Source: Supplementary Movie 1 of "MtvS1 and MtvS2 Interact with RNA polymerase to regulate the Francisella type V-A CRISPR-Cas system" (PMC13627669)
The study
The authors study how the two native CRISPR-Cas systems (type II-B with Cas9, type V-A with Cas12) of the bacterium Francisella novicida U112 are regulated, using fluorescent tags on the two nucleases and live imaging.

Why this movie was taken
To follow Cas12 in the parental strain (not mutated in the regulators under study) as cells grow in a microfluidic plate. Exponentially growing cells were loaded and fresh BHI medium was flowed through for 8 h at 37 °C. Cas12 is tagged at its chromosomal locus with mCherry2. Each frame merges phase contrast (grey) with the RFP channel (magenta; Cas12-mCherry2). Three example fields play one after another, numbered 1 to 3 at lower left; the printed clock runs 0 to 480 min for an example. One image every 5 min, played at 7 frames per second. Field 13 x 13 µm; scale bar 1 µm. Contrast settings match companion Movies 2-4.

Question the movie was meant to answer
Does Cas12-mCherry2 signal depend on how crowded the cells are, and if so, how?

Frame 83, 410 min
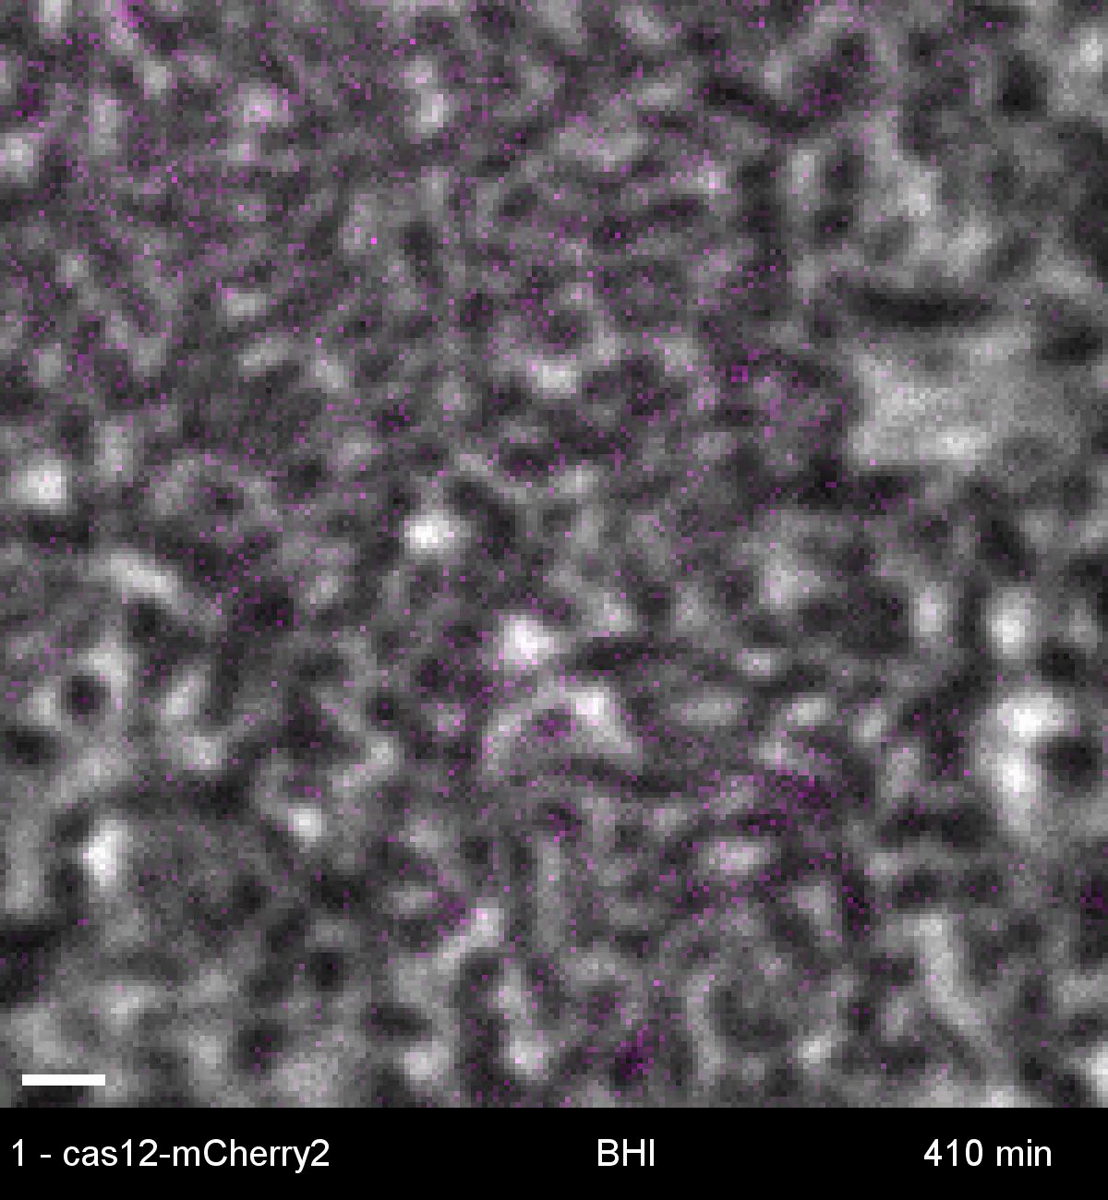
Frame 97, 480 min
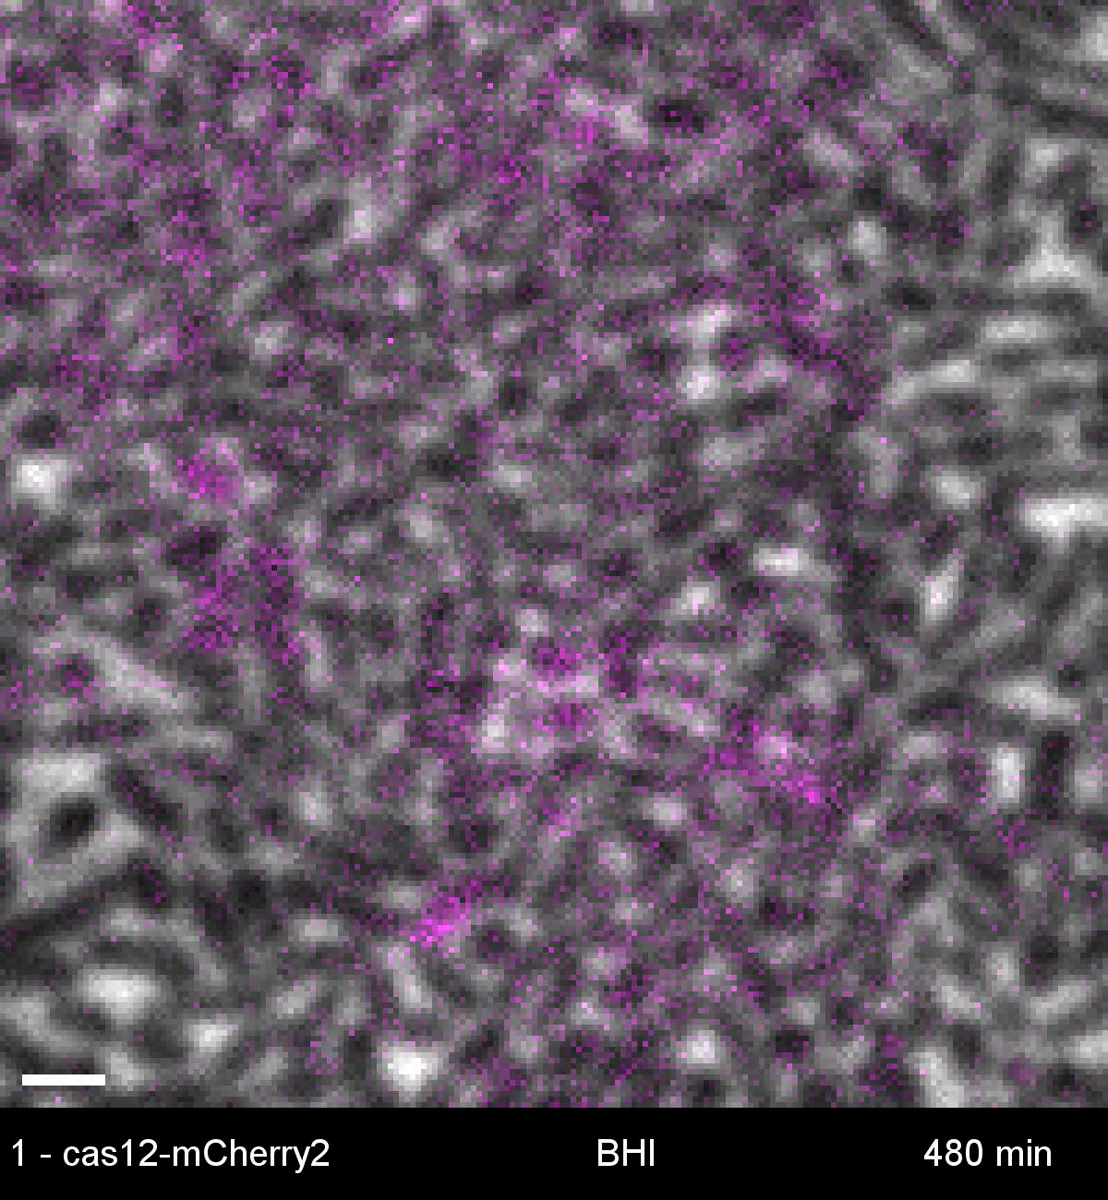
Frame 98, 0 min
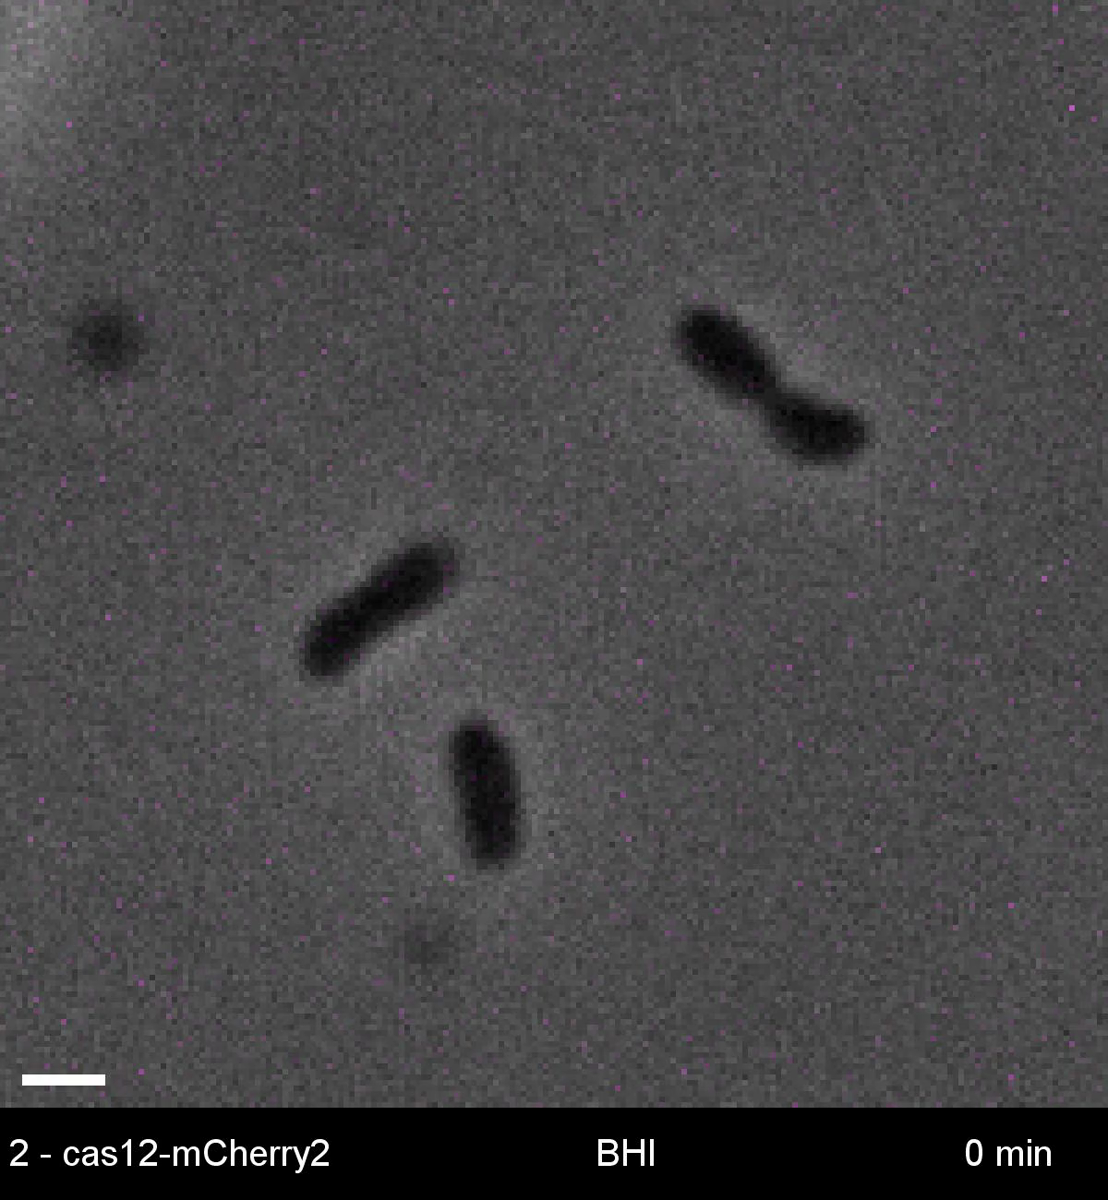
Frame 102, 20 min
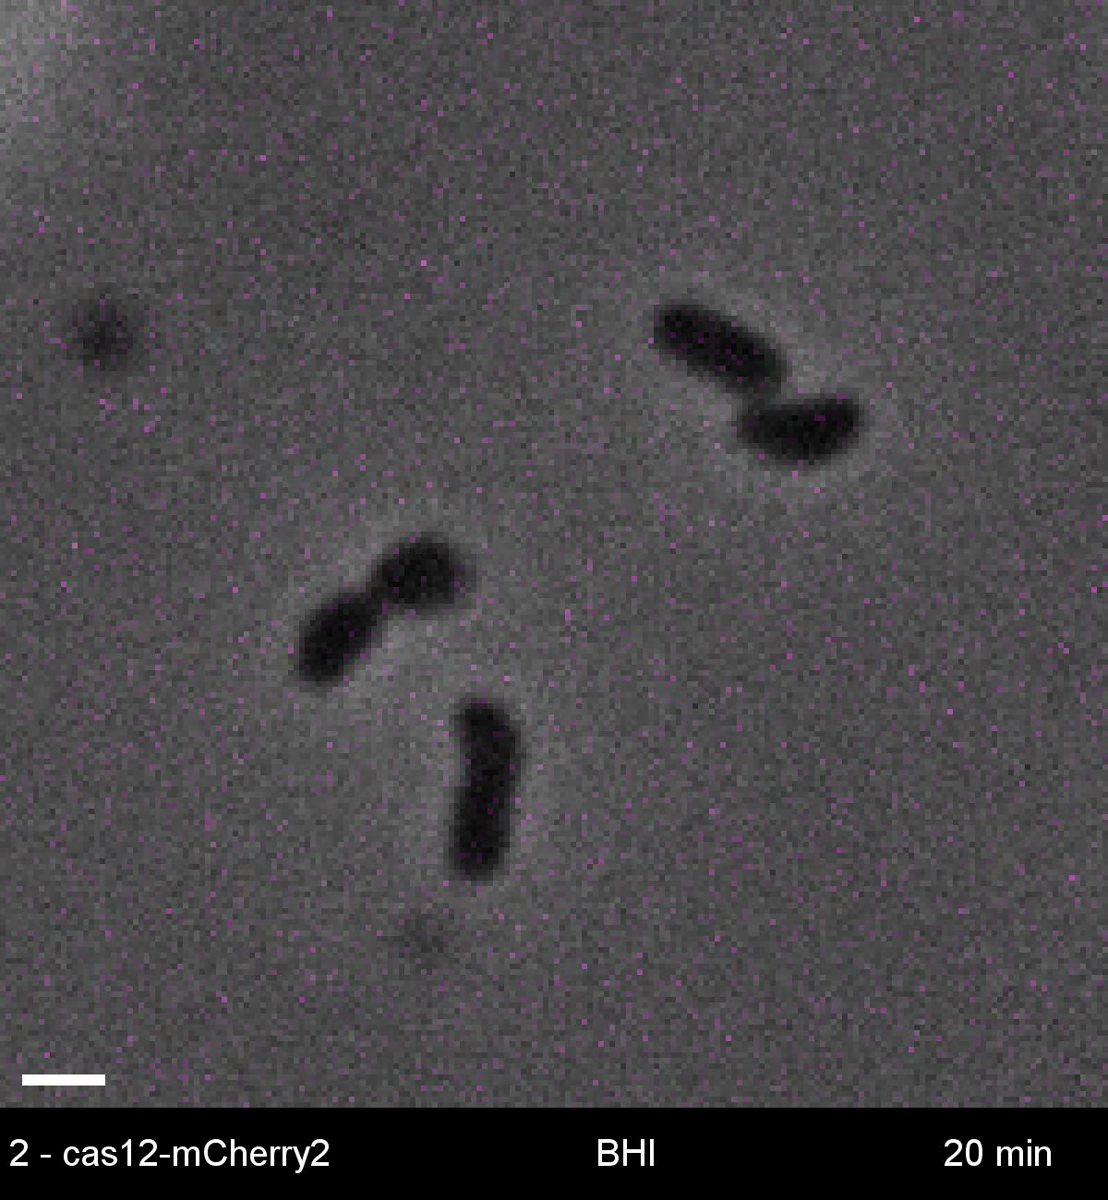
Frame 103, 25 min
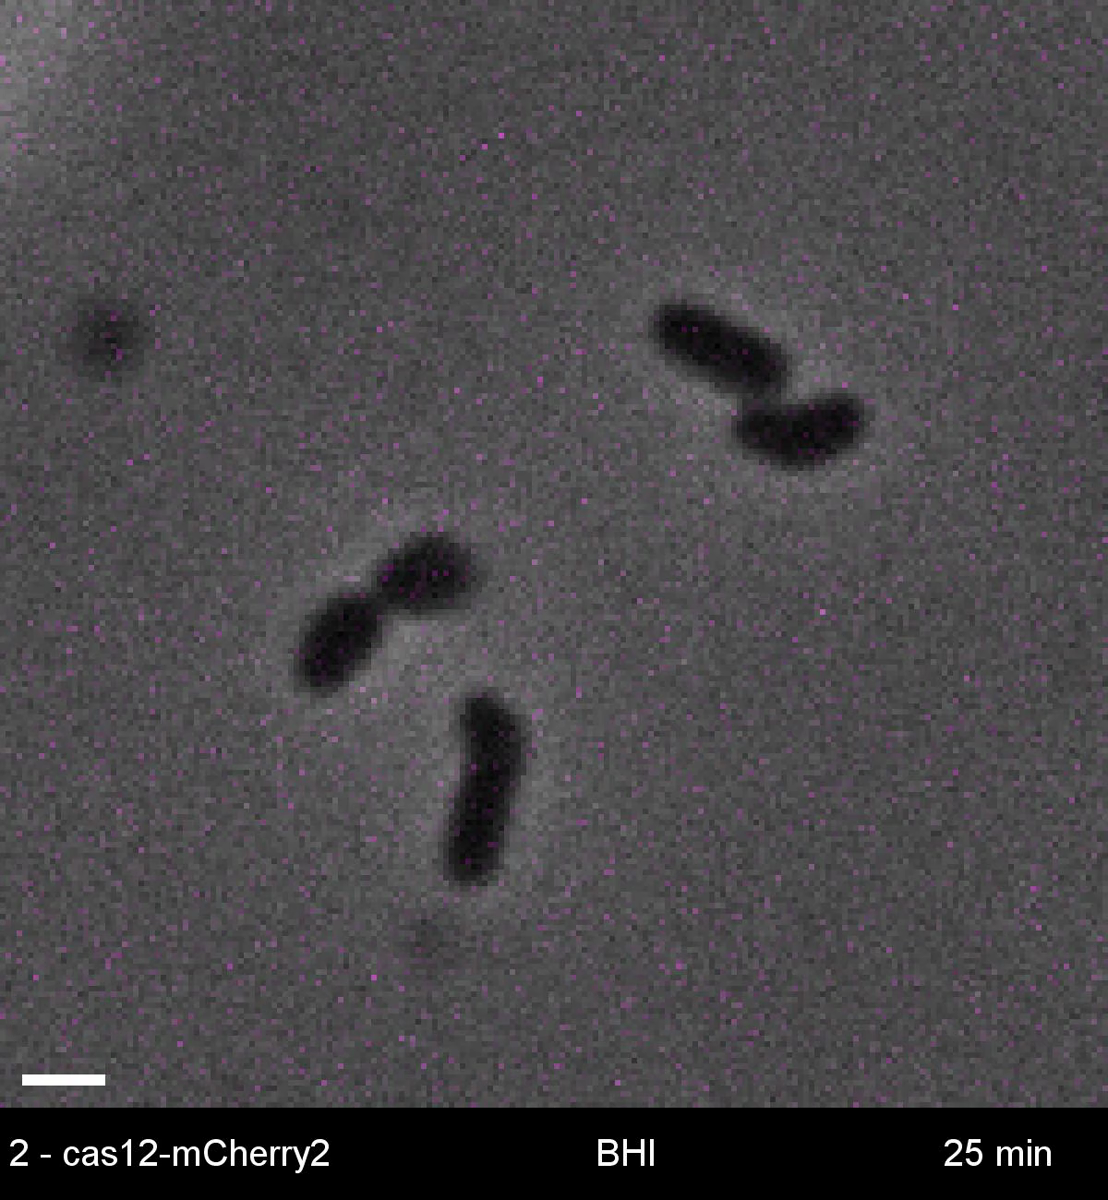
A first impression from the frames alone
Cas12 rises late, after sustained packing, and not at cell contact. Frames: cells touch by about 185-210 min and are crowded by 250-290 min, yet Cas12-mCherry2 over cells starts to climb only at about 345-370 min and is still rising at 480 min, in three of three fields. The delay from first contact is about 2.5 h, two or more doublings. Inference: the cue is probably something that builds up during confinement (a secreted product, shortage, slowing growth) and not touch itself. Fluorophore maturation and a detection threshold account for part of the delay.

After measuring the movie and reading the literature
Cas12 lights up late in crowded Francisella cells
In packed Francisella colonies the CRISPR protein Cas12 starts to glow about 5.5 hours into growth, well after cells first touch, and because most uncrowded cells bathed in old culture fluid also light up, crowding itself is not needed, much as the paper already argues.

What could not be tested comes first. These movies contain no never-touching cell, no constitutive or untagged control, and no single-layer signal per cell, so neither the cue nor a role for touch can be settled here.

The observation holds. In 3 of 3 crowded fields the red signal is flat while cells touch and pile up, then climbs until filming stops at 480 min. Fitting each frame to its field's final pattern dates the start to 325, 345 and 325 min; a cruder tile rule gives 360-385.

The delay is shorter than claimed. The median tile is 90% covered at 220, 290 and 260 min, so detectable Cas12 follows local crowding by 55-105 min. Fields switched to spent medium take 25-60 min to show signal. What is left unexplained is at most roughly 80 min, not 2.5 h, and this subtraction is rough. The background also falls at 300-310 min in all six parental fields, nearly to the clipping floor, and may hide earlier signal.

Crowding itself is not needed. About 3 h into spent medium, in groups of two to four cells, 6 of 8 cells with the native fusion and 9 of 9 with the plasmid reporter are lit. Before the switch 0 of 6 native-fusion cells were lit although 5 touched a neighbour. Against a simple reading, 2 of 8 stayed dark beside lit cells, and only 3 of 8 stood clear of neighbours (2 of 3 lit). Contact is not sufficient; that it is irrelevant is not shown. The paper adds that heat removes the activity and that cas12 RNA rises within an hour through MtvS1. Secreted signal, shortage and stress remain unseparated.

Complete arrest is unlikely as the trigger: dense fields still rearrange when Cas12 begins (20-min correlation 0.45-0.55 at 340-360 min) and settle by about 420 min. Earlier slowing is possible. A chamber-wide, MtvS1-dependent slowdown is only a weak lead, because cell area in sparse fields rose another 17-25% after 420 min.

Two cautions remain. The brightest tiles are colony centres, where layers probably stack. The mtvS1 movies have a background below the display floor; they argue against a strong rise, not a weak one.

The finding and its explanation are essentially the source paper's; main Fig. 4 was not available. Nearest outside work is quorum control of cas genes in Serratia (PMC5179492) and delayed quorum onset under flow (PMC5030672). Only the timing and cell counts are added.

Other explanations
1. Growth arrest triggers Cas12 (15%). Against: in 3 of 3 dense fields the pattern rises at 325-345 min while cells still rearrange (20-min image correlation 0.45-0.55 at 340-360 min, 0.79-0.87 at 420). For: slowing before 325 min is not excluded; correlation measures motion, not growth; in spent medium arrest and signal go together.
2. More layers or out-of-focus light (contributes 30%; sole cause 10%). For: brightest tiles are colony centres. Against: rise of about 14-, 9- and 17-fold after 340 min, partly inflated by the near-clipped floor; mutant fields packed similarly without magenta, but their floor is clipped.
3. Background step and threshold set the apparent onset (20% for part of the delay). Cannot make the spatial pattern.
4. Inlet change near 300 min triggers it (5%). Steps match the 1 h/4 h/3 h programme of the spent-medium runs; not documented for this movie. Movie 2 had the same step without the strong rise.
5. Contact with a long delay, or contact as an added input (20%). Not excluded: no never-touching lit cell was found.

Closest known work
NEAREST: PMC13627669 (source, opened): the same density dependence and same inference of a secreted cue; left as new is only the timing (325-345 min; 55-105 min after local crowding) and per-cell counts in the authors' own movies. PMC13484505 (preprint, opened in passages): same text and movies. NEAREST OUTSIDE: PMC5179492 (opened): quorum sensing raises type I-E, I-F and III-A cas expression in Serratia; other species and systems, batch culture. PMC6234860 (opened): P. aeruginosa type I-F; quorum sensing and slow growth both raise CRISPR activity; no packed-colony imaging in the passages read. PMC5030672 (opened): P. aeruginosa under flow switches a quorum reporter on at 16 h versus 9 h without flow, well after matrix builds up; same delayed-onset logic, different gene. PMC12462963 (abstract only): quorum sensing represses type III-A in S. aureus.

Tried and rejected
A check failed (import); a check returned nothing; redone on binned frames. Block-matching expansion was limited by whole-pixel steps and gave near-zero growth in visibly growing sparse fields, so not used. Open-versus-packed comparison cannot date onset, as no open area is left after about 340 min. My earlier wording that sparse parental fields 'freeze' is withdrawn: their cell area still rises after 420 min. My earlier wording that 'single' cells show touch is not required is narrowed: a check shows most lit cells touch or adjoin a sister. Movie 2 separate dark objects above 3 units: 0 of 63 at 350 min and 15 of 136 at 470 min; not used as isolated-cell evidence, since objects were not checked for neighbours, but it does show that a minority in sparser fields is lit late. The 1 of 4 lit before the switch in Movie 6 is weak (4.7 SD) plasmid leak or bleed-through. mtvS1 movies are rejected as a quantitative zero. Magenta units are not compared between growth and spent-medium movies.

